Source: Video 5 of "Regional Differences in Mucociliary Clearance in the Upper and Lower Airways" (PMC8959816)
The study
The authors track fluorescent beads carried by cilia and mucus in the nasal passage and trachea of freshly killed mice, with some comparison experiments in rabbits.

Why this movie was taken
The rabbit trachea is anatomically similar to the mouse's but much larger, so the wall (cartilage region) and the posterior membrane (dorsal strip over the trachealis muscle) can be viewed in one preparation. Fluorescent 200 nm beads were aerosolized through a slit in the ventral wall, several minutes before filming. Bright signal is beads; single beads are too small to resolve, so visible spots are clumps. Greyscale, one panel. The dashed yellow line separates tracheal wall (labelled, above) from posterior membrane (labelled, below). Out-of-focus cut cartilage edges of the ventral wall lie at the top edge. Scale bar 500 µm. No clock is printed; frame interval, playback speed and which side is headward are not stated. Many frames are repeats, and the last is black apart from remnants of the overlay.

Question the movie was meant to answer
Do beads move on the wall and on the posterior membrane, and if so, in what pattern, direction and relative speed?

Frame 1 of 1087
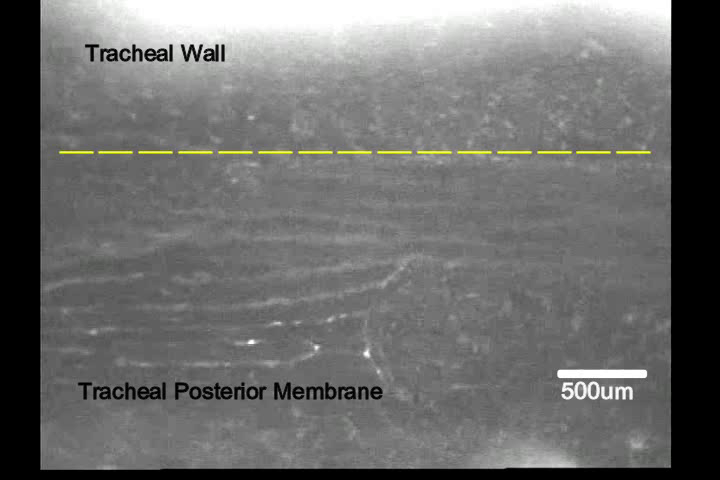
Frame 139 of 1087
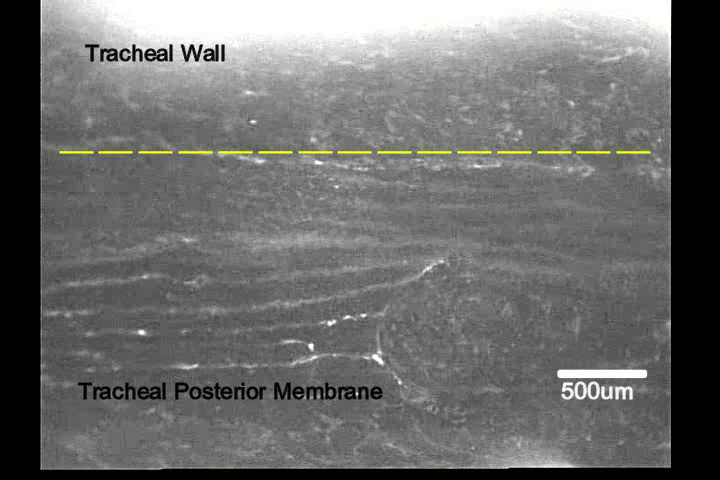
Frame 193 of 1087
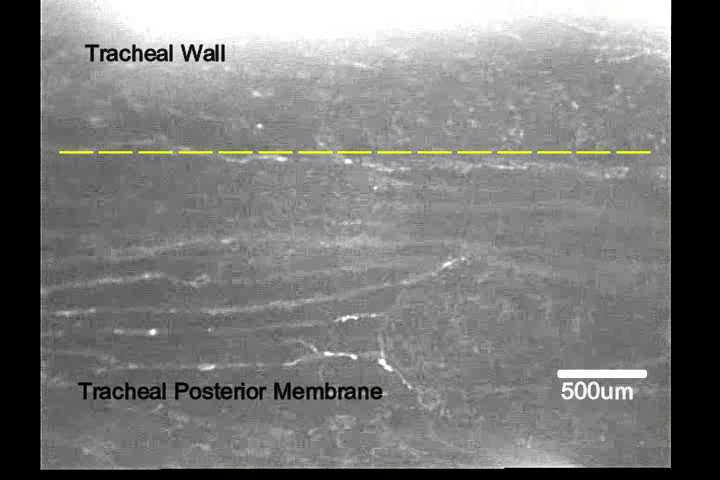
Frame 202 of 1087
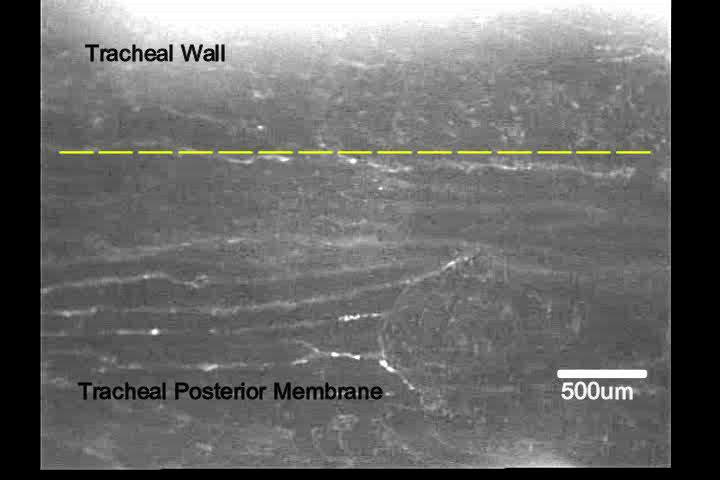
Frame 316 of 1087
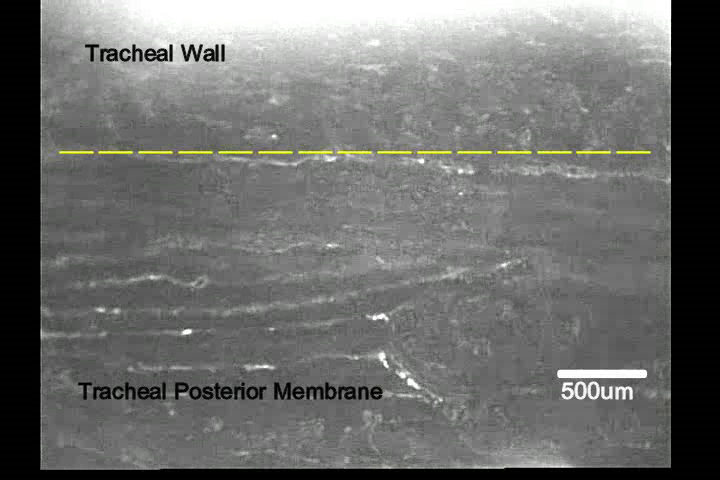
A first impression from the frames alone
A stationary zone in a moving mucus field stalls, packs and splits the incoming streams. Seen: bead rows shorten into compact clumps at the upstream rim (316-580, 793-958). Other beads slide along the rim away from the border, while lines on the border-facing side bypass it. The speckle inside does not travel along the axis. Early on the rim creeps by about 70 µm, part of which is preparation drift. No downstream edge is clear, so this could be the upstream boundary of a larger slow zone rather than a round island. Known: transport needs ciliated cells beating in aligned directions and mucus free to slide. Inference: adherent mucus, a flattened aerosol droplet, a damaged or poorly ciliated area, a lymphoid-type epithelium or misaligned cilia could all do this. The background does not mention such a zone, and its upstream pile-up shows how a small defect could load nearby mucus.

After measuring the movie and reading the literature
Mucus flow parts around a motionless island
In one movie of one rabbit windpipe, an island about 1.2 by 0.5 mm on the back membrane stays still while bead-carrying mucus streams pile up at its upstream edge and slip past on both sides.

The tests that would give the cause (cilia imaging, mucin stain, washing, other rabbits) cannot be run here. What follows is one island in one movie of one rabbit.

Airway mucus is carried headward by cilia, and the authors describe it on the rabbit's posterior membrane as linear rivers. One part of that membrane does not take part. In a lens-shaped area about 1.2 by 0.5 mm, specks of bead signal hold their places through the movie, with at most 2 pixels of axial drift, against the flow. The same measurement on lanes nearby gives 4-9 pixels per 20 frames. The specks shift sideways with the preparation, so they are not a camera or compression pattern. Next to the rim the pattern does change, with match falling to 0.44, so only the core is constant.

The moving mucus responds. Bead signal builds at two rim sites while an interior control stays flat; the lower deposit leaks along the flank. Lanes bend to both sides. One tracked clump slowed from about 8 to 2-4 pixels per 20 frames near the rim, while another upstream kept 5-6; but the first had also moved at 4-5 far upstream, and its final steps may follow a different clump. So packing and parting are well supported, slowing less so. Speckle ends downstream, but the dim band beyond is little darker than ordinary gaps between lanes, so a shadow is weakly supported. The early 80 µm rim movement is not drift; it looks like a bead-laden skirt yielding around a fixed core.

Absent, sparse or arrested cilia is my first choice (45%): specks lie where they fell, and tracheal particles do not cross even a small epithelial breach. A stuck mucus plaque (33%) is close behind; a similar-looking patch travels past at 19-26 pixels per 20 frames, and the yielding skirt suits mucus. A tissue bump is possible, and damage during opening cannot be excluded.

None of five mouse movies shows an equal, although static plaques beside moving rivers appear in two. There is no second rabbit movie.

The parts of the source paper read, its supplement and its one rabbit figure do not mention or plot the island. The paper does say stationary plaques are common in mouse trachea. The broad fact is known; new is one measurable example on the fast membrane, with packing and parting. Eight searches found no paper describing that, within titles and abstracts of openly licensed work. Interest is moderate: a solid observation, an untested cause, n = 1.

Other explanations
1. Adherent mucus or dried plaque over ciliated tissue (about 33%). For: stationary plaques were often seen in mouse trachea; a similar-looking speckled, bright-rimmed patch travels freely nearby at 19-26 px/20 frames, frames 781-1061, match r 0.55-0.77, so cohesive mucus patches exist here; the rim peels early. Against: no axial creep, strain or detachment of the core for over 900 frames despite load on its rim.
2. Raised or different tissue: lymphoid-type bump, fold, scar (about 15%). For: smooth lens outline, deflected lanes. Against: no relief or focus difference seen; tissue type cannot be read.
3. Flattened aerosol droplet or bubble (about 5%). Against: constant core pattern.
4. Imaging artefact: drift, focal depth, fixed pattern, compression (about 2%). Against: lateral drift shared with the ring, and the same measure detecting motion beside it.
Misaligned cilia or a local vortex would move the specks; none of 87 time points showed a net shift, although rotation was not measured separately.

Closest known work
Nearest: PMC8959816 (opened, passages). Same: stationary bead plaques in trachea and failure to cross a breach. Differs: mouse, mostly wall; no parting or packing described; the posterior membrane is presented as uniformly linear. Left as new: one measured example, in rabbit, on the posterior membrane, of beads packing at and parting around such a zone.
PMC7966670 (opened, passages): sheep trachea; cilia beat in some patches while appearing stationary in others after room air or hypertonic aerosol. Same: patchy arrest. Differs: no flow mapped around a patch.
PMC5678121 (opened, one passage): OCT flow imaging and injury of ciliated epithelium in Xenopus, plus mouse trachea tracking. Differs: submerged fluid, not surface mucus.
PMC11092836 (opened, passages): cilia coverage and patchiness modelled against clearance in washed tissue. Differs: cell-scale patches, no mucus.
PMC5434541 (opened, passages): particle tracking on sheep and pig trachea, including stationary particles; no island in the passages.
PMC5596833, PMC8620232, PMC517808, PMC9060506 (abstract openings only): anchored mucus bundles, goblet threads, frog-palate injury, elastic strands; related causes of stalled mucus.
The papers the source cites for stagnant mucus were not opened.

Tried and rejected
Preparation drift as the cause of rim movement: rejected (axial drift at most 2 px, opposite direction). Fixed-pattern or compression artefact: rejected (speckle follows lateral tissue drift). Open-ended slow zone: not favoured because speckle ends near x 590, but not excluded: the dim band beyond moves only 1 px/20 frames (IQR 0-2) with few beads to track. Block-wise PIV over 40 frames reads zero on smooth lane stretches and under overlay text, so its zeros were not used. Early-late local correlation map: not specific, because lane geometry also persists (0.6-1.0 over much of the membrane). Rim-row tracking after about frame 250 jumps between features and was not used. Absolute speed not claimed: if frames ran near 30 per second, incoming lanes would be about 3 mm/min and the border stream about 4.7, but the rate is unstated.

